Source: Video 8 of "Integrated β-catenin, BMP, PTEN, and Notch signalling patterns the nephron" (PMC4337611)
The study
The authors culture whole kidneys from E12.5 mouse embryos on membranes and use drugs and mouse mutants to study how nephrons, which form beside the branching ureteric bud, acquire their segments.

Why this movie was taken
To follow a β-catenin signalling reporter while other pathways are altered. Kidneys carry TCF/Lef::H2B-GFP (green, nuclear; reports β-catenin/TCF transcriptional activity). Earlier work described this reporter as active in the ureteric bud. There are six conditions in three columns and two rows; each shows brightfield with GFP above and GFP alone below. Top: control (CTRL), 4 µM LDN193189 (BMP receptor inhibitor), 20 µM Ly294002 (PI3K inhibitor; the caption writes Ly294003). Bottom: 1.5 µM CHIR (GSK-3β inhibitor, used to activate β-catenin signalling), CHIR plus LDN193189, CHIR plus Ly294002. Live imaging with a 4× objective. Printed clock 0 to 2820 min, 48 frames, so about 60 min apart. Scale bar 250 µm.

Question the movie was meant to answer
How do reporter signal and kidney growth and shape change over time in each condition, and do they differ between conditions?

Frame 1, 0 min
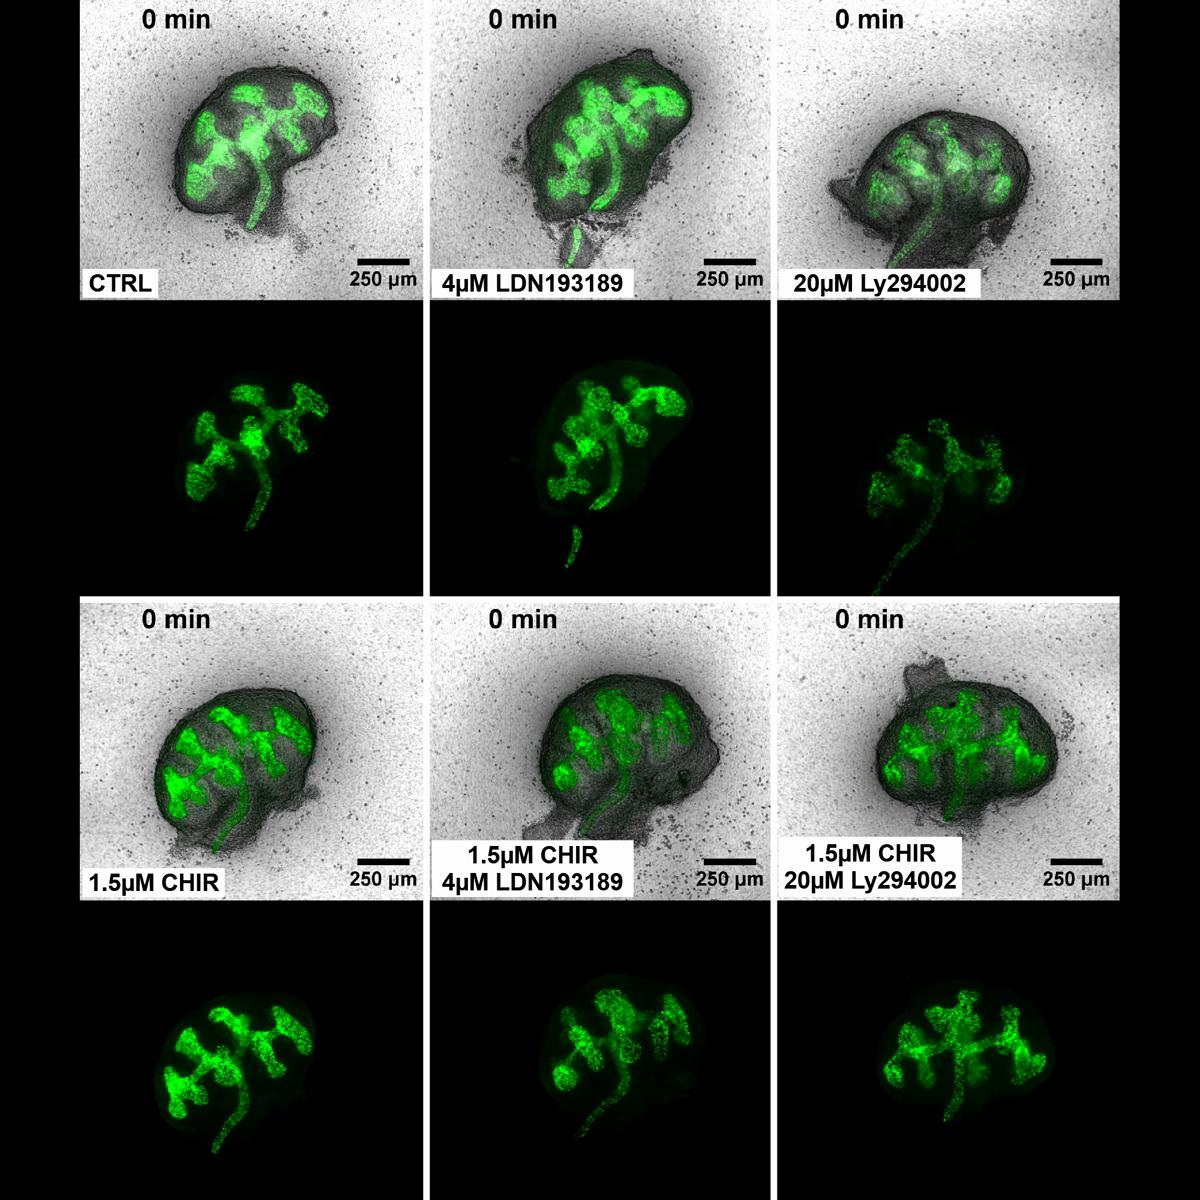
Each explant is an E12.5 kidney in which two tissues instruct each other. Ureteric bud epithelium branches into the surrounding mesenchyme, driven largely by mesenchymal GDNF. In return, Wnt9b from the bud prompts nephron progenitors capping its tips to form epithelial vesicles, which elongate and acquire proximal-to-distal segments. β-catenin acts in both tissues, and its level is thought to influence progenitor fate. CHIR blocks GSK-3β, so β-catenin escapes degradation and activates TCF/Lef targets. Adding LDN193189 or Ly294002, with or without CHIR, asks whether BMP or PI3K signalling alters that response.

At the start, all six kidneys have a ureteric stalk and a few generations of branches, many ending in swollen or T-shaped tips. Reporter-positive nuclei outline this tree, speckled because H2B-GFP marks individual nuclei, while the mesenchyme between branches is nearly dark. β-catenin/TCF activity is therefore detected mainly in the bud, with no clear reporter-positive nephrons yet.

The kidneys are not matched: the Ly294002 explant has a bud tree about as large as control's, but its reporter is only a little over half as bright, probably from starting variation if drug exposure has just begun. Each is best judged against its own start. Because H2B-GFP is stable, it will reveal new activation more promptly than signalling loss.

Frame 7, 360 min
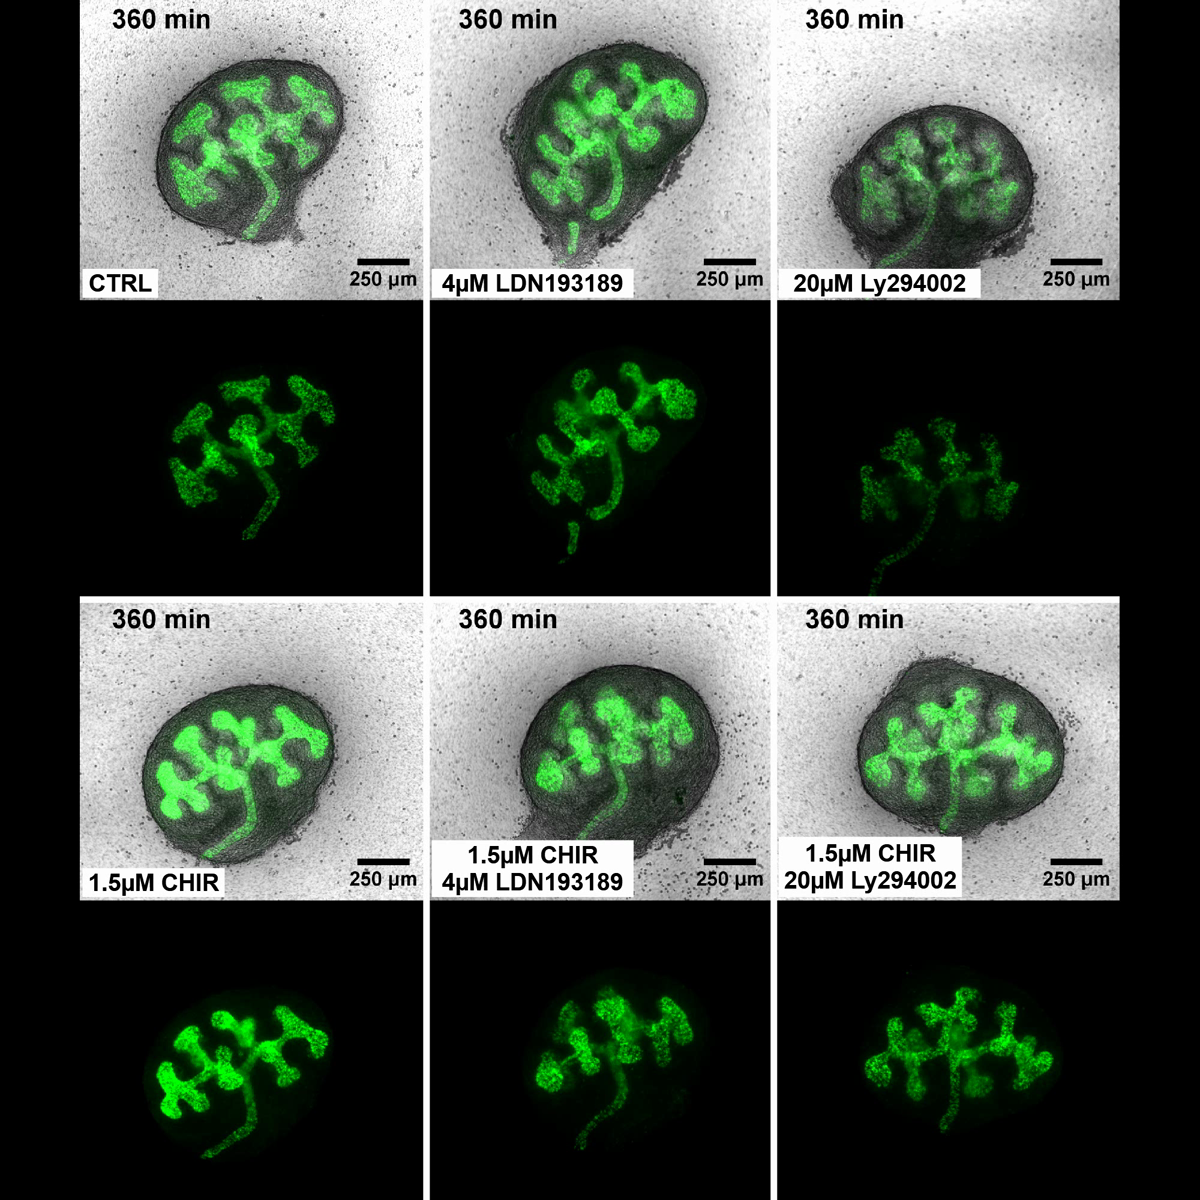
Over these six hours the ureteric buds keep branching and the explants round up and spread on the membrane. In control and LDN193189, tips broaden or split into paired lobes, so BMP receptor inhibition has not visibly stopped branching. The Ly294002 kidney enlarges least; its tips reshape but advance little. PI3K acts downstream of GDNF/Ret in bud outgrowth, so weakened growth signalling is plausible, although this explant began with a dimmer reporter. CHIR plus Ly294002 expands more, partly as its edge tissue merges into the outline. In CHIR plus LDN193189, one branch draws out a thin neck behind its swollen tip.

TCF/Lef::H2B-GFP stays in the bud, with no clear new activation in mesenchyme even with CHIR. The early brightening in the CHIR overlays is mostly display, as GFP alone shows no matching jump. Progenitors may not yet have built up detectable reporter, since β-catenin accumulation, transcription and GFP maturation take hours, or their response may be below threshold.

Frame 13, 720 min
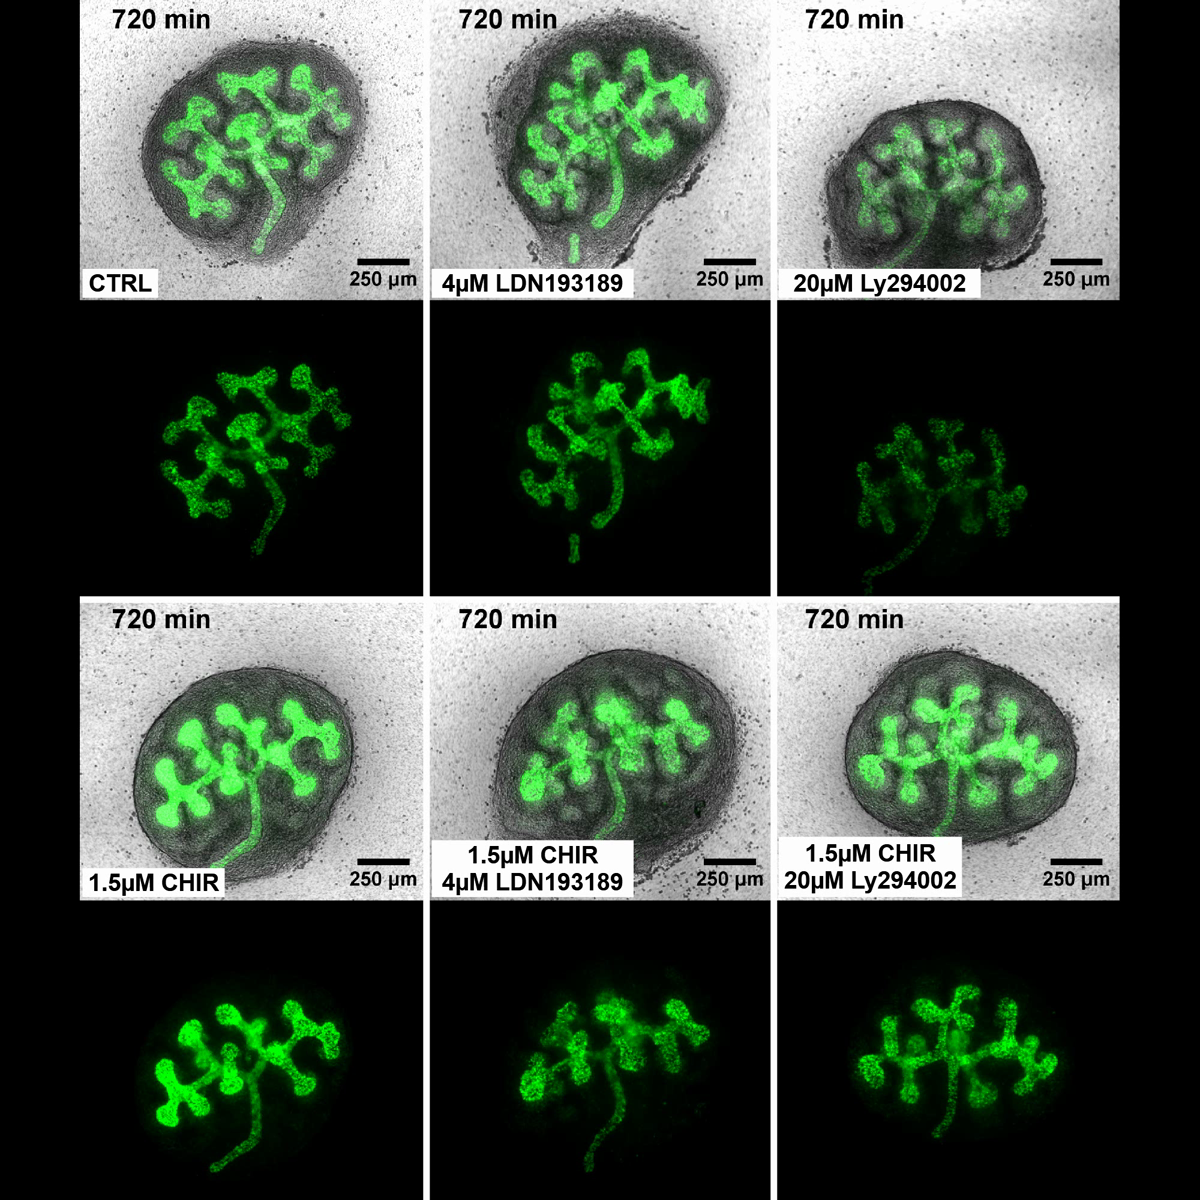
The bud and mesenchyme are beginning to respond differently across treatments. Control buds continue iterative branching: broad tips resolve into T-shaped pairs and the stalks between them lengthen as the explant spreads. LDN193189 buds also keep dividing into crowded lobes, so blocking BMP receptors has not stopped branching so far. Ly294002 buds do split into small lobes, but the kidney gains least area, about 20% since the start against about 50% in control. With CHIR, alone or with Ly294002, the explants expand while many tips remain rounded on narrowing stalks, with fewer new forks than control. Bud reporter in the CHIR kidneys has risen about 15 to 25% since 180 min, against 6 to 8% in control and LDN193189, so CHIR is already raising β-catenin/TCF output in the bud itself, which may help keep tips from dividing.

In CHIR plus LDN193189, pale rounded clusters emerge gradually in mesenchyme, some well away from bud tips. These are probably condensing mesenchymal cells, perhaps early nephron aggregates. Very faint TCF/Lef::H2B-GFP is just starting to appear in mesenchyme in all three CHIR kidneys and in none of the others: in some of these clusters, around tips with CHIR plus Ly294002, and patchily with CHIR alone. It is far weaker than the bud, so brightfield still gives the clearer view of the clusters.

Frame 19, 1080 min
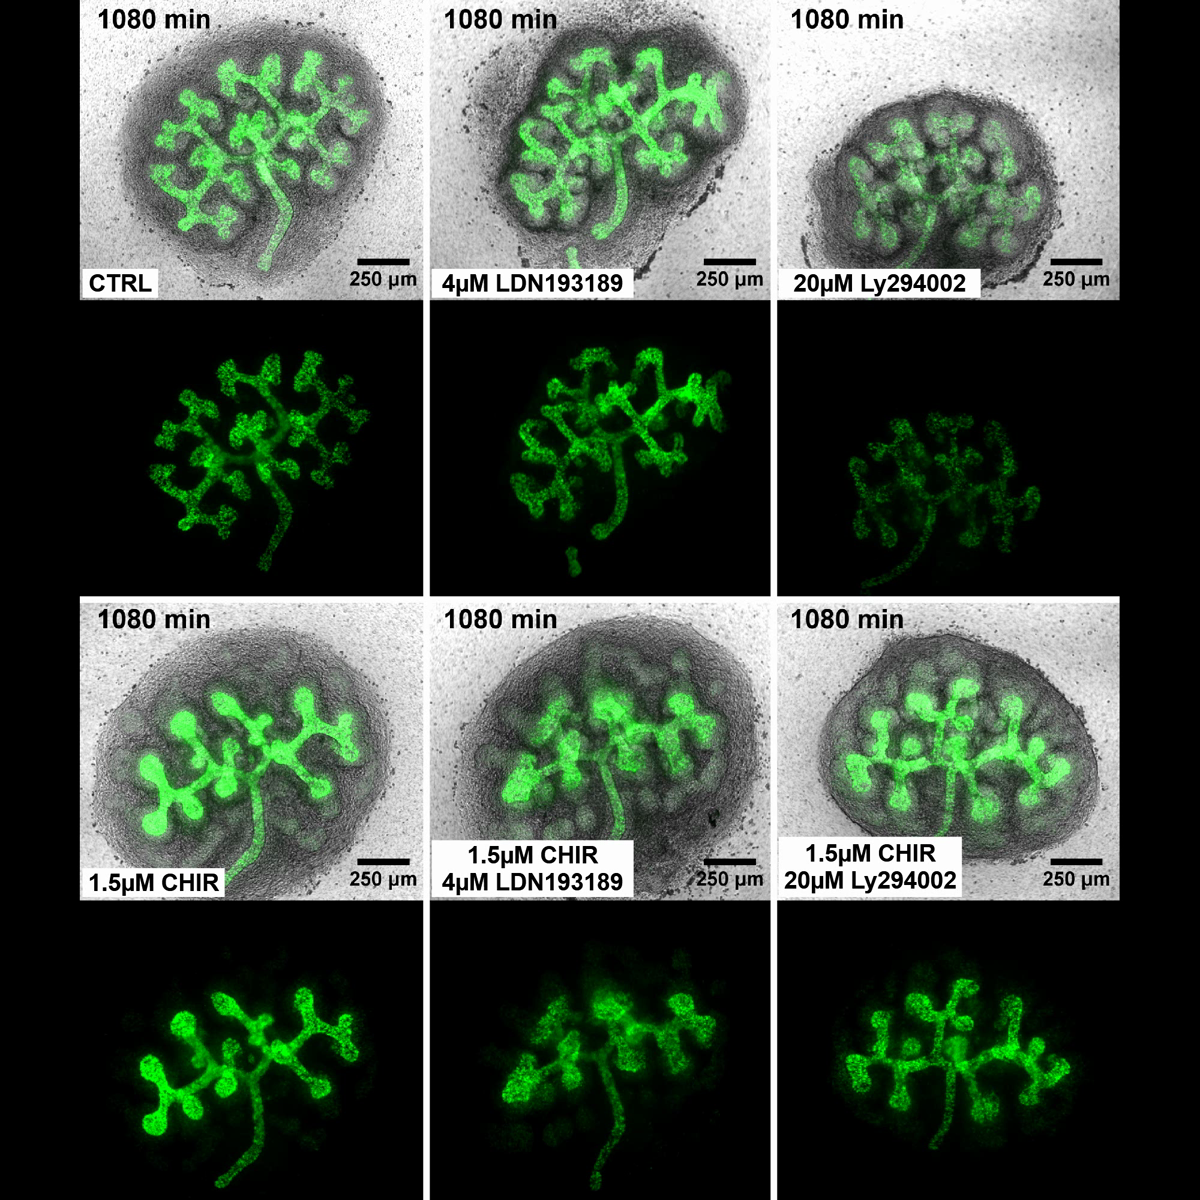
In the CHIR explants, the mesenchyme is now clearly responding. Scattered rounded clusters appear away from the bud in all three, so they do not depend on BMP inhibition; they are most obvious with LDN193189, plentiful with Ly294002 and fainter with CHIR alone. TCF/Lef::H2B-GFP, barely detectable at the start of this interval, has grown into weak patches that match many clusters; none appear without CHIR. They are probably nephron progenitors induced together: in the same study's lineage movie, clusters formed under 1.5 µM CHIR descend from Six2 progenitors, which largely lose Six2 reporter by about 980 min. Aggregation and reporter build-up take hours, which would explain the delay.

CHIR-treated buds, meanwhile, barely fork: their bulbous tips persist on thinning stalks while the surrounding tissue spreads. Progenitors leaving the cap to differentiate could deprive tips of GDNF, or β-catenin could act within the bud itself. Control buds keep bifurcating into smaller tips. LDN193189 buds continue too, and their mesenchyme draws into lobes around them. Ly294002 buds add lobes slowly, and their reporter has begun to fall, by about an eighth since 720 min.

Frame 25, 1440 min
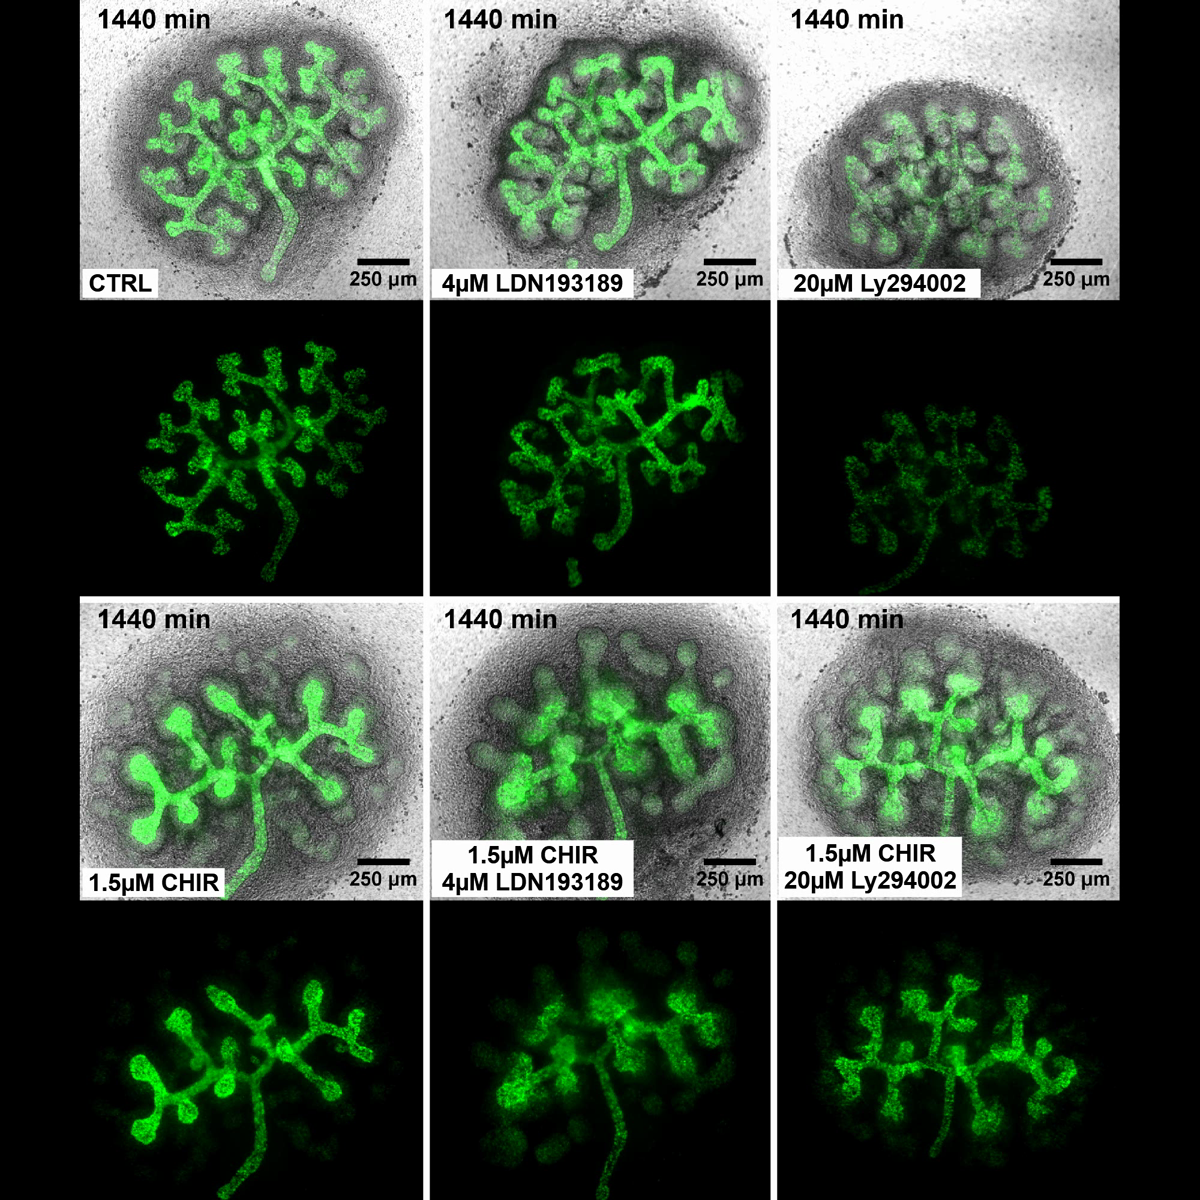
In the CHIR explants, mesenchymal cells are organising into discrete bodies with their own β-catenin/TCF activity. With CHIR plus LDN193189, the clusters gradually enlarge, sharpen, and in places lengthen or join into sausage shapes. TCF/Lef::H2B-GFP now fills bodies well away from the bud, matching their brightfield outlines, so out-of-focus bud glow is a poor explanation. They are probably nephron aggregates or vesicles, though any lumen remains unproven. Clusters with CHIR alone are smaller and dimmer; with CHIR plus Ly294002, many crowd around bud tips and carry faint signal. BMP signalling may therefore restrain this response. Other cultures of E12.5 reporter kidneys likewise responded faster and more strongly to CHIR plus LDN193189 than to CHIR alone (PMC4400645), so starting variation is unlikely to explain it all.

CHIR-treated buds still scarcely fork, and with CHIR alone their reporter has dropped about a fifth from its 720 min peak, twice the control drop; the bud's response may be transient. Control and LDN193189 buds keep dividing, and pale bodies beside LDN193189 tips carry weak reporter of their own. The Ly294002 kidney spreads and adds small lobes, so PI3K inhibition slows rather than abolishes branching. Its reporter has lost about a quarter since 720 min, more than control, pointing to falling β-catenin/TCF output in its bud as cells divide and dilute old H2B-GFP.

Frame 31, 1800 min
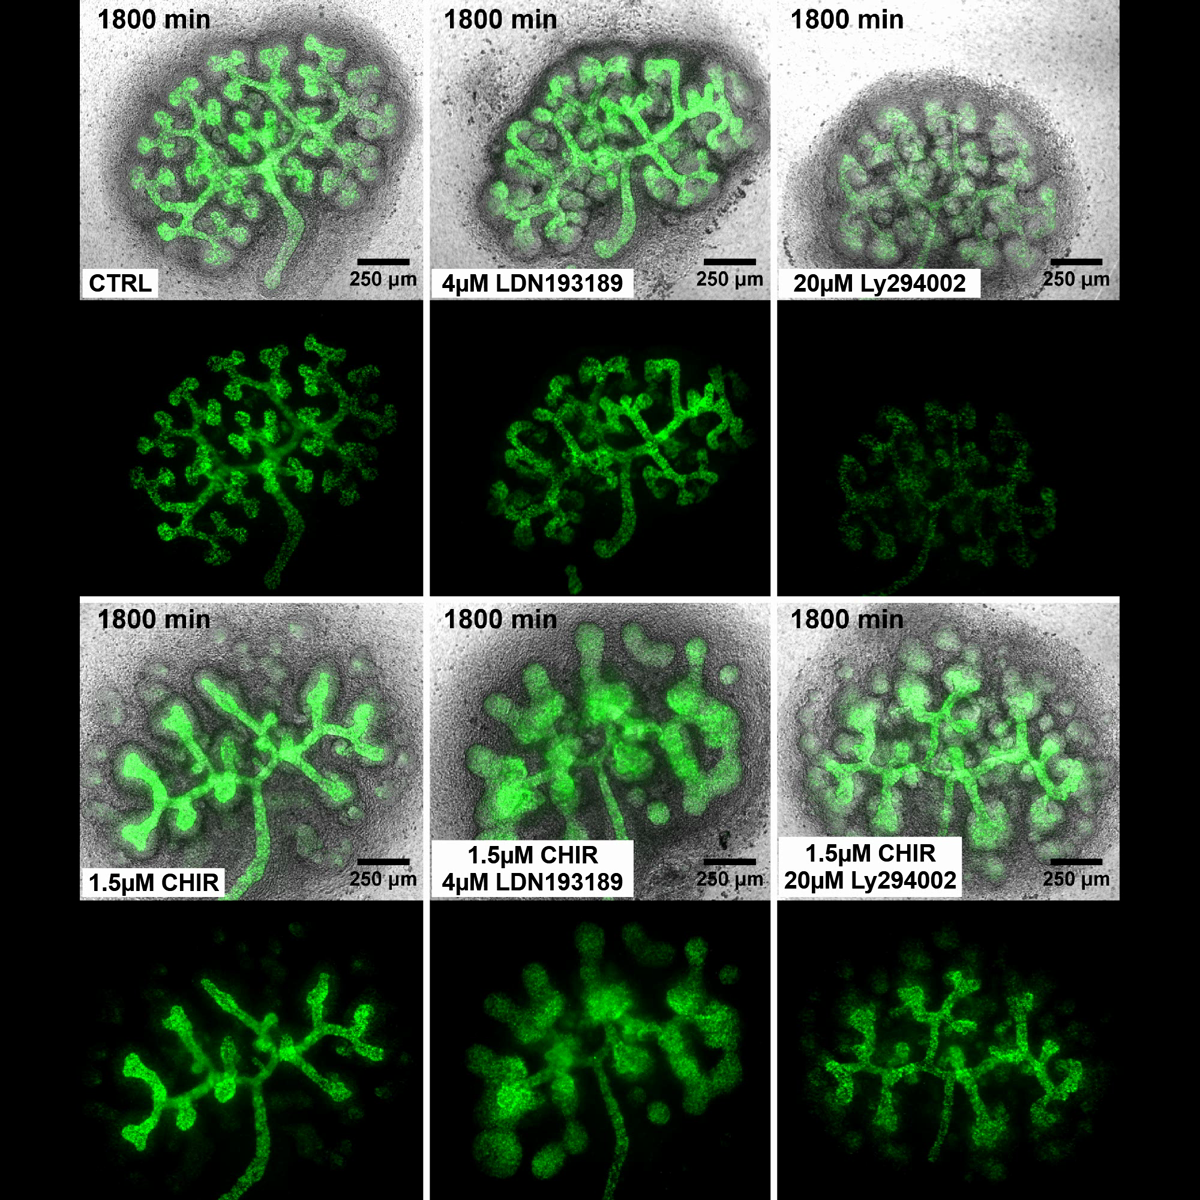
Β-catenin/TCF activity is rising in the mesenchymal bodies, most strongly when BMP receptors are also inhibited. With CHIR plus LDN193189, these bodies brighten steeply, many more than doubling, showing speckled TCF/Lef::H2B-GFP nuclei throughout, and several merge into continuous masses around the bud tips, partly hiding them. LDN193189 alone produces no comparable signal, so the drugs appear to cooperate; reporter build-up in persisting cells and added cells could both contribute. With CHIR plus Ly294002, many bodies round up and sharpen, as compacting or epithelialising nephron aggregates might, yet their reporter stays weak. Organisation and reporter level thus need not rise together. CHIR alone leaves the bodies small, scattered and mostly dim. In other cultures, CHIR-treated progenitors migrated away from the tips, whereas adding LDN193189 kept them around the tips (PMC4400645), which fits these layouts.

CHIR buds are not fully arrested: with CHIR alone, some bulbous tips draw out into fingers and others flare or begin to split. Control buds continue to fork. LDN193189 buds now add tips more slowly than control, among pale lobes with weak reporter that are probably early nephrons; nephrons forming in untreated kidneys also carry this reporter (PMC4400645). Ly294002 kidneys change shape little while their bud reporter keeps fading.

